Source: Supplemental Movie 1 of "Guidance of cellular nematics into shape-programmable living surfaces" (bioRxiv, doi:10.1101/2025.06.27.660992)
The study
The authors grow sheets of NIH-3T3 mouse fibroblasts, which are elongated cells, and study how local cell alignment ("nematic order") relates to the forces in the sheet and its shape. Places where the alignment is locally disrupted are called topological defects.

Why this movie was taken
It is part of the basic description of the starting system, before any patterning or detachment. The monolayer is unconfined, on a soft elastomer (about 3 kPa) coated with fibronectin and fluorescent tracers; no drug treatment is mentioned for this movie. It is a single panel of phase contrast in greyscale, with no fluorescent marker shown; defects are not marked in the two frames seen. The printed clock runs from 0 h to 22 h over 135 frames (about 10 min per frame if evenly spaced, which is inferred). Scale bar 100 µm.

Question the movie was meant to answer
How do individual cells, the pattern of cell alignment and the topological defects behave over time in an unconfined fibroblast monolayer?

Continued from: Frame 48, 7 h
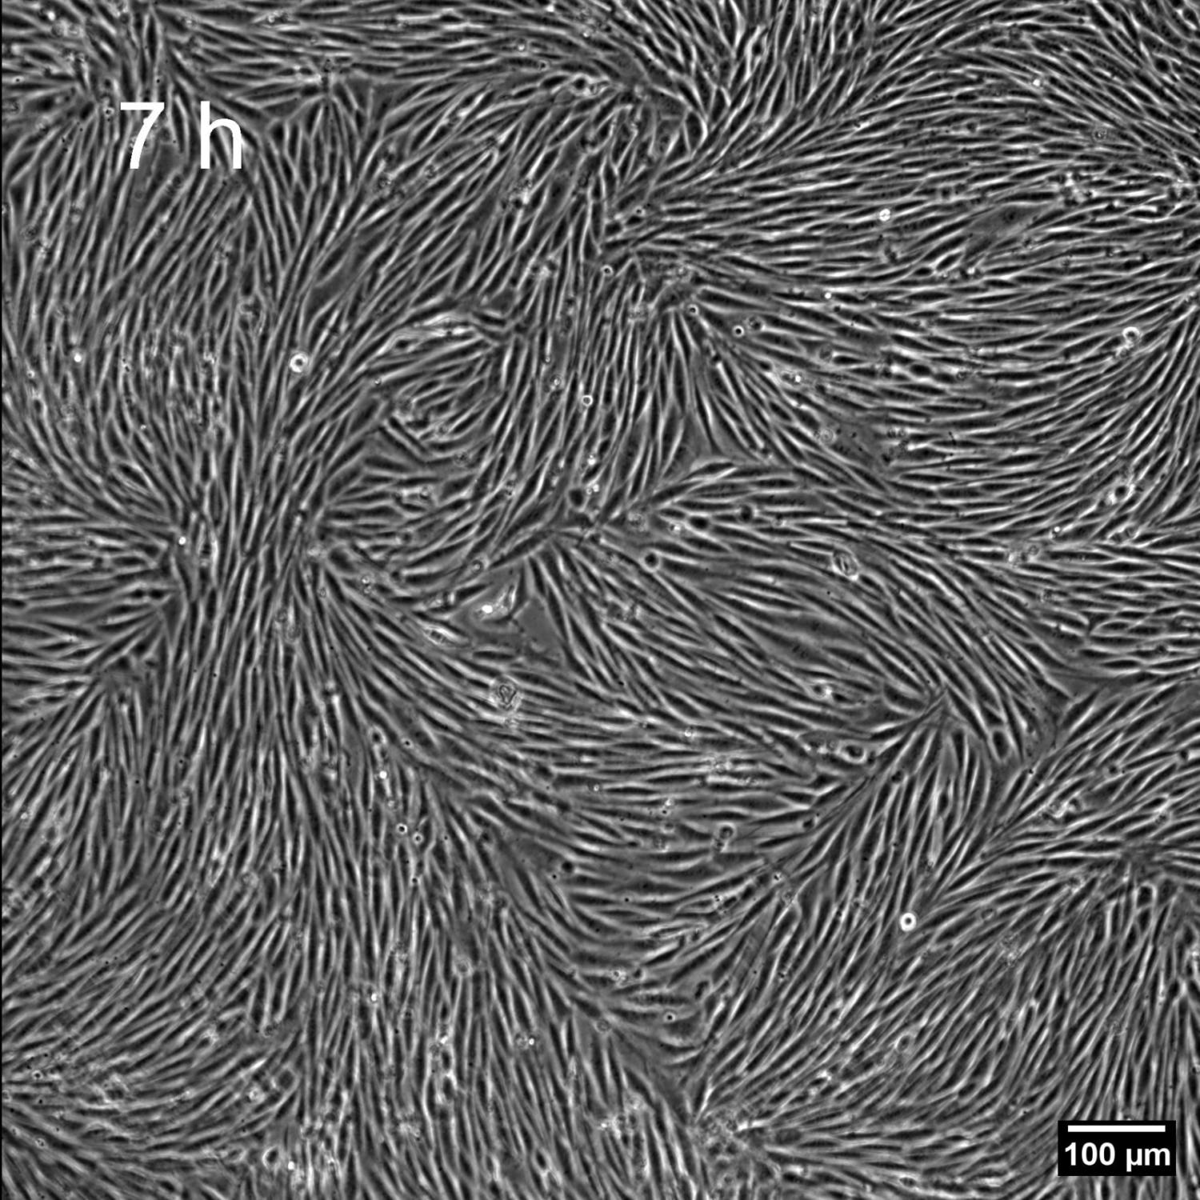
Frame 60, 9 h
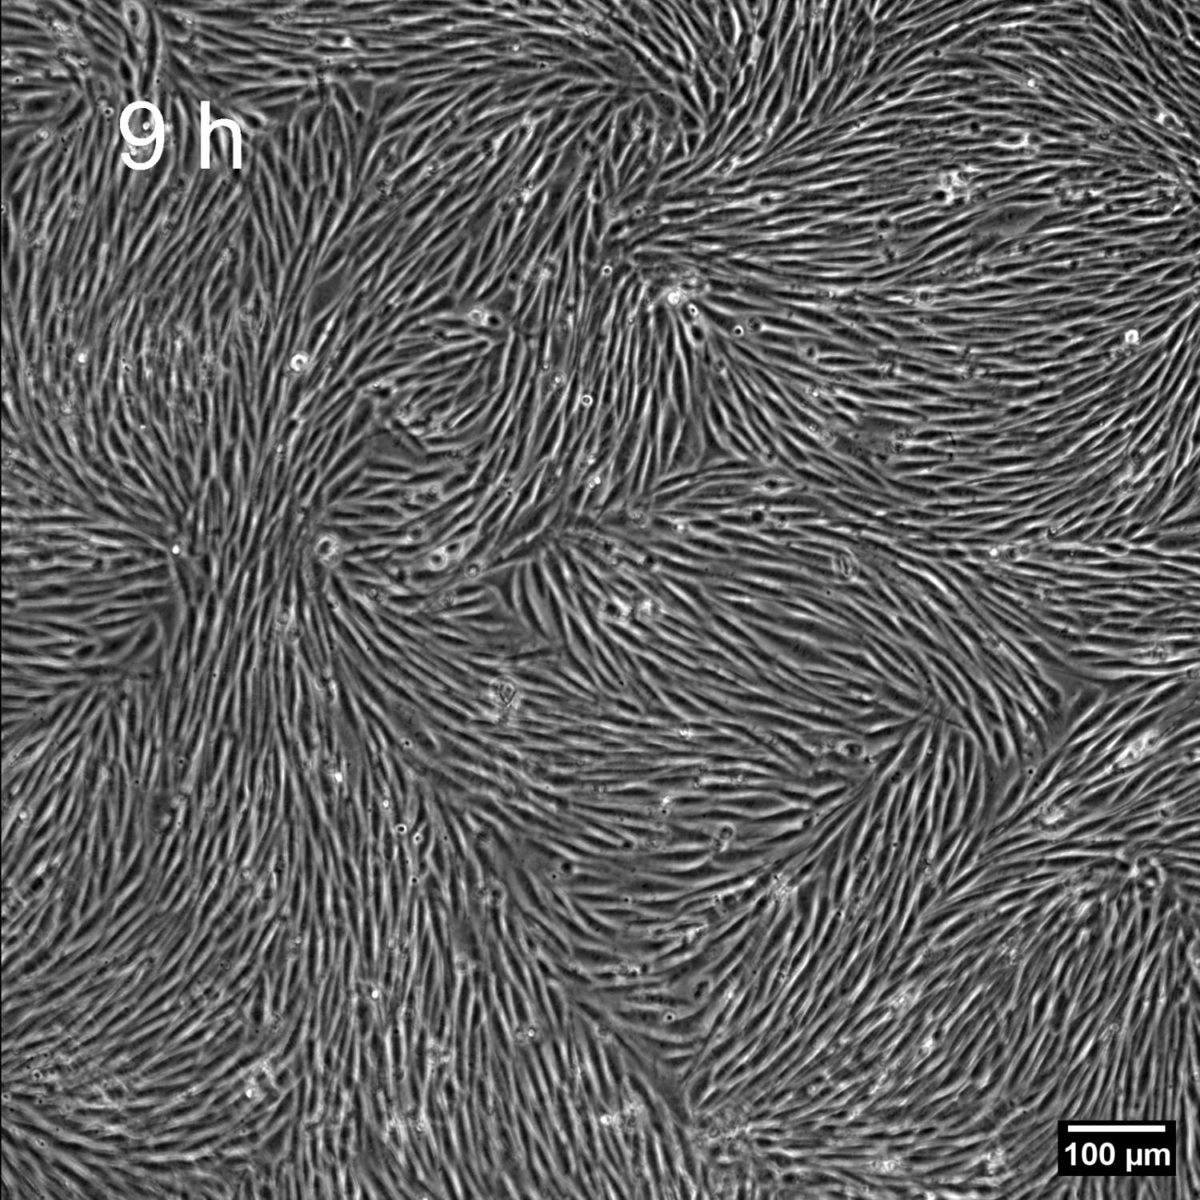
The sheet is filling the central gap without resolving the defect around it, partly by dividing at the gap's edge. The bright, two-part body in the trefoil-like pocket flattens within about 10 min, leaving dark cell bodies that lengthen into spindles, which favours mitosis, although the cell was never outlined clearly enough to exclude retraction and respreading. Soon after, a cell along the pocket's lower edge rounds up, forms an unmistakable two-lobed pair lying along the local axis, and flattens within about half an hour. Daughters, together with thin cells spreading from the sides, then cover most of the bare-looking substrate, whose area roughly halves between 7 and 9 h. Yet three domains still meet there on different axes: the defect lies in the alignment and does not require a hole.

Proliferation continues nearby. To the right of the pocket, a cell brightens and separates into a probable daughter pair, somewhat oblique to its neighbours. By 9 h, a cell has rounded at the right fan's tip, probably entering mitosis, while both fans still abut the column. The rounded cell in the column stays rounded throughout.

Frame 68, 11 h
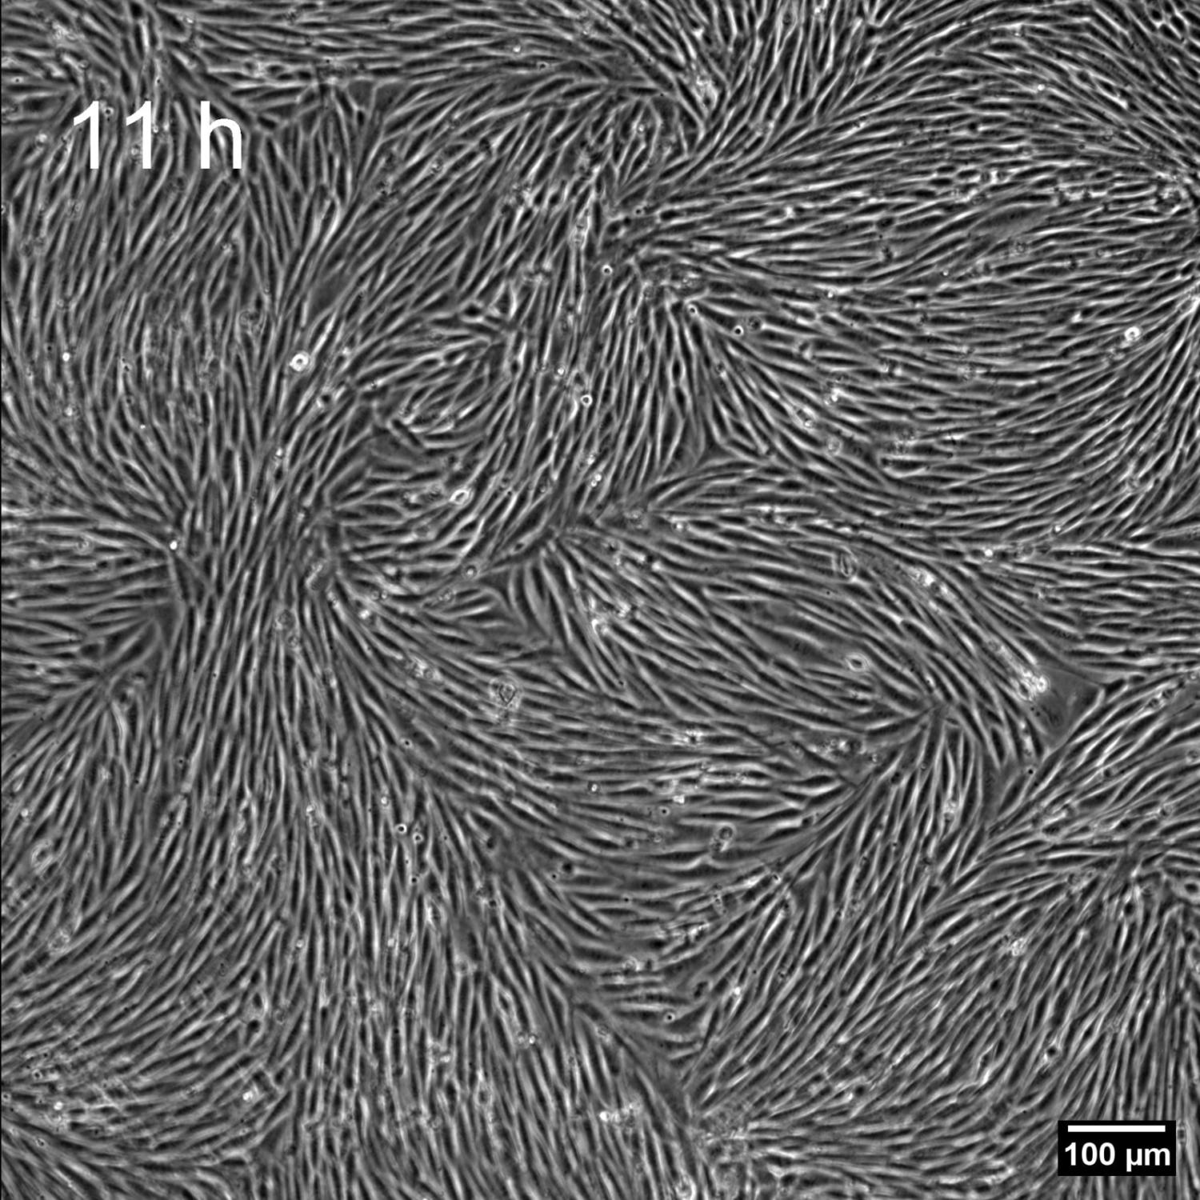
The sheet keeps dividing around its defects while the domains hold their axes, and rounding cells briefly reopen a gap at one junction. Toward the right edge, three domains meet at a trefoil-like, probably −1/2, defect occupied by flat cells. A cell on its right flank rounds up and then merges back into the layer within tens of minutes. Next, a cell on the left flank rounds up and becomes bright and blebbed by 11 h, probably in division. The smooth, flat area nearly doubles over the interval, probably because rounding neighbours withdrew from its edge, so division can open such a gap before its daughters respread.

In the arch of cells below it, a rounded cluster flattens into spindles that follow the existing curve. The rounded cell at the right fan's tip disappears within about 20 min, consistent with mitosis, and both fans still abut the column. On the column's upper flank, the cell that was already rounded at 7 h remains a bright ring at 11 h, too long for routine mitosis, so it is probably dead or arrested.

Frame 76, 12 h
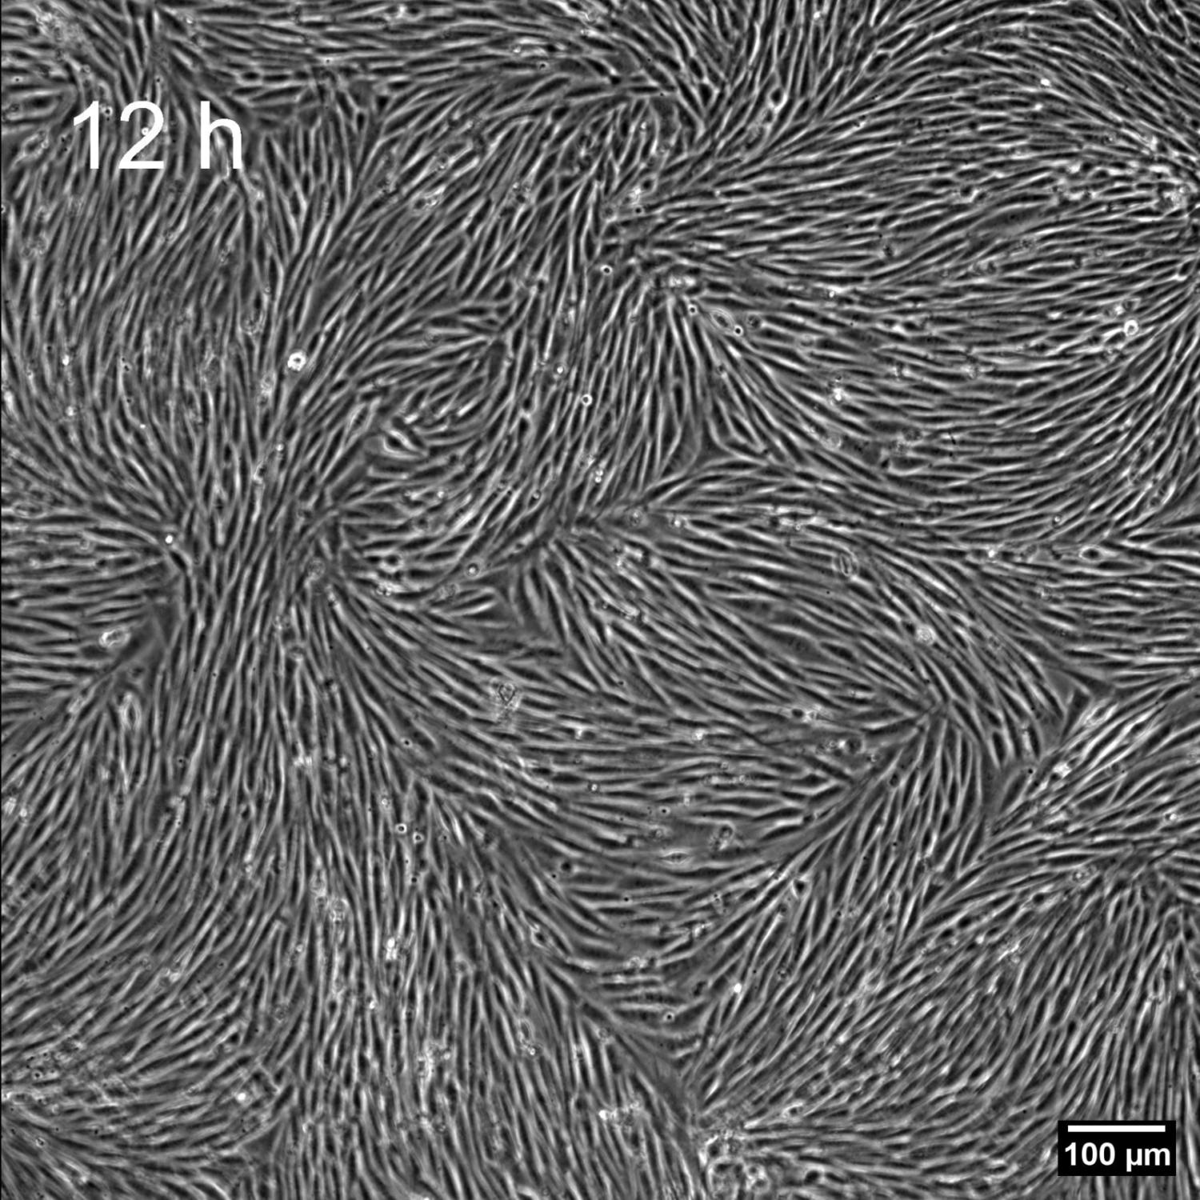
The sheet is closing the trefoil gap near the right edge while keeping its alignment mismatch. The blebbed cell on the left flank stays bright at first, then merges back into the layer within about 20–30 min, consistent with cytokinesis and respreading. The broad flat area shrinks over the same period, and spindle cells occupy much of its left side by 12 h, leaving a small triangular remnant. Rounding probably opened the gap and respreading, with neighbours crawling in, closed it. Three domains still meet there.

Late in the hour, several spindle cells on the right flank become phase-bright together while staying parallel. Most have probably thickened under lateral crowding or contraction, but one at the gap's edge is blebbed by 12 h, suggesting mitosis. To the left of the arch, another cell briefly becomes a two-lobed pair and then respreads, and the arch keeps its bend. A new rounded cell also appears at the left fan's lower edge. Both fans still abut the column, but their tips have moved apart by very roughly 15 µm since 11 h, so these like defects are not completely pinned.

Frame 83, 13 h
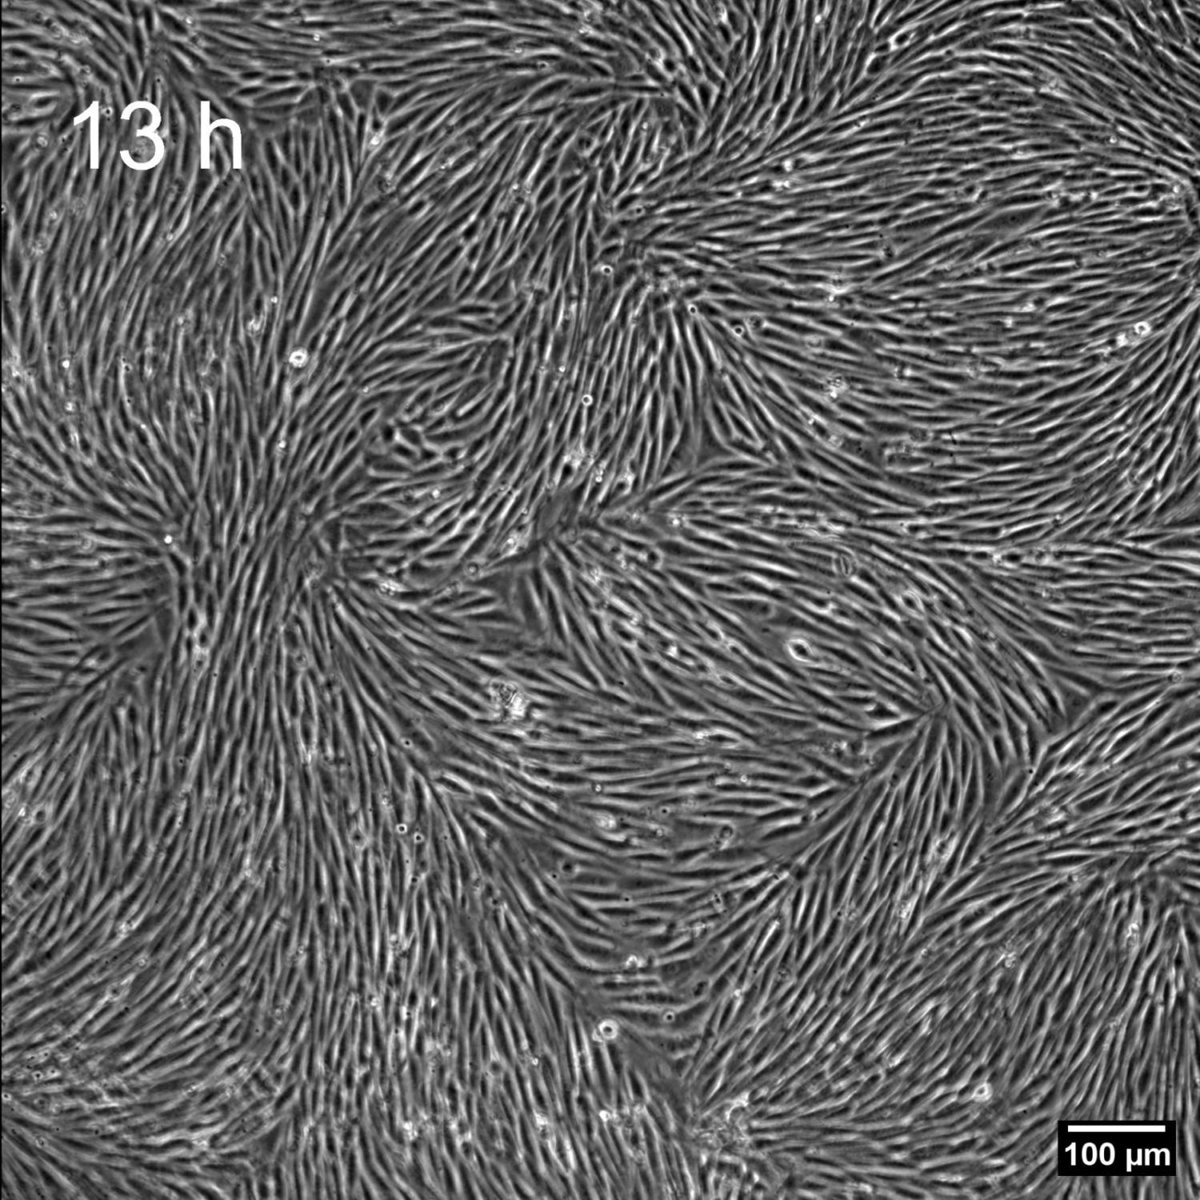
The sheet keeps opening and closing small gaps along its domain boundaries while the alignment pattern stays put. On the seam between the central trefoil-like junction and the smaller one above and to its right, spindle cells give way to a smooth, flat patch during the second half of the hour, as cells just above brighten. Those neighbours have probably contracted or begun rounding, leaving a thinly spread cell or bare substrate, perhaps because cells pulling along different axes hold together less well there.

Beside the trefoil near the right edge, the phase-bright group fades over most of the hour into ordinary parallel spindles. Its gap-side members do not behave alike: the blebbed cell gives way within about 10 min to compact, dark bodies along the file, probably daughters, while another bright body lingers for about half an hour. Division and transient thickening therefore both seem to contribute. The rounded cell at the left fan's lower edge disappears early, consistent with mitosis. In the domain right of the centre, a cell becomes teardrop-shaped by 13 h, its tail suggesting incomplete detachment as it rounds. Both fans still abut the column, whose rounded bright cell persists, further favouring death or arrest.

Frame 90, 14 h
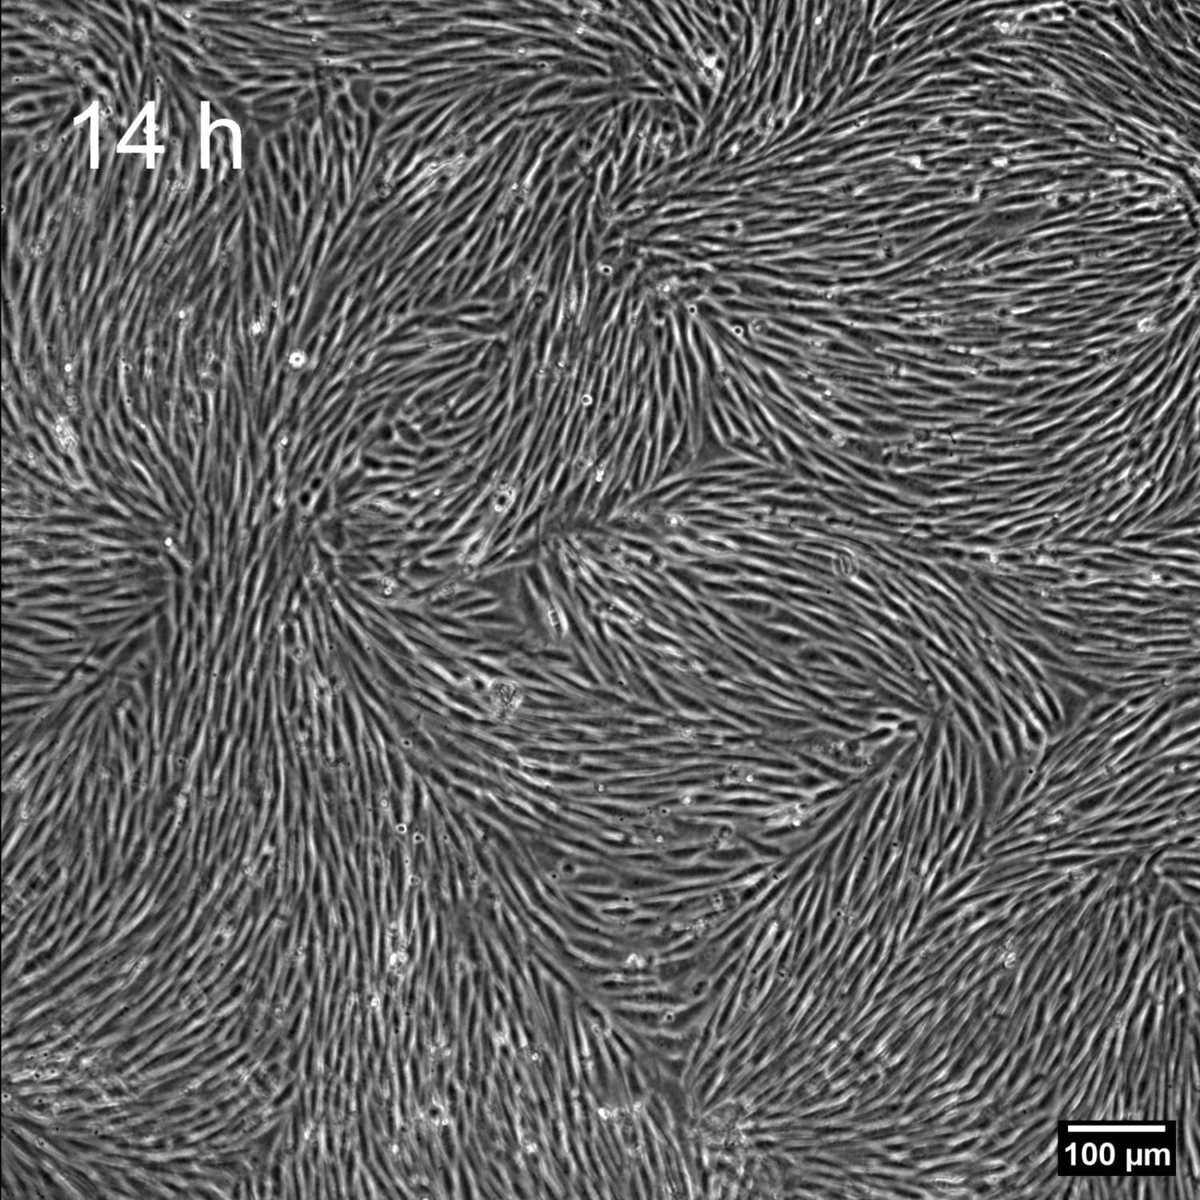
The sheet is closing the seam gap seen at 13 h and completing several divisions, with the domains keeping their axes. Above the central trefoil-like junction, spindle cells replace the smooth patch within about half an hour. Neighbours probably respread or slid in along their axes, so such gaps look like brief local slack where domains meet rather than lasting tears. The central junction still holds a small, smooth triangular remnant, little changed since about 10 h, so most of its gap has filled but the last part resists.

The teardrop-shaped cell becomes two-lobed early in the hour and then flattens into the layer, supporting mitosis. At the right fan's tip, a cell brightens and leaves a pair of compact, dark cell bodies, probably daughters respreading. On the pocket's right flank, a spindle cell shortens and brightens along its neighbours' axis by 14 h, perhaps in division, while another rounds just above the seam. Both fans still abut the column, so division at a defect's core again fails to displace it.

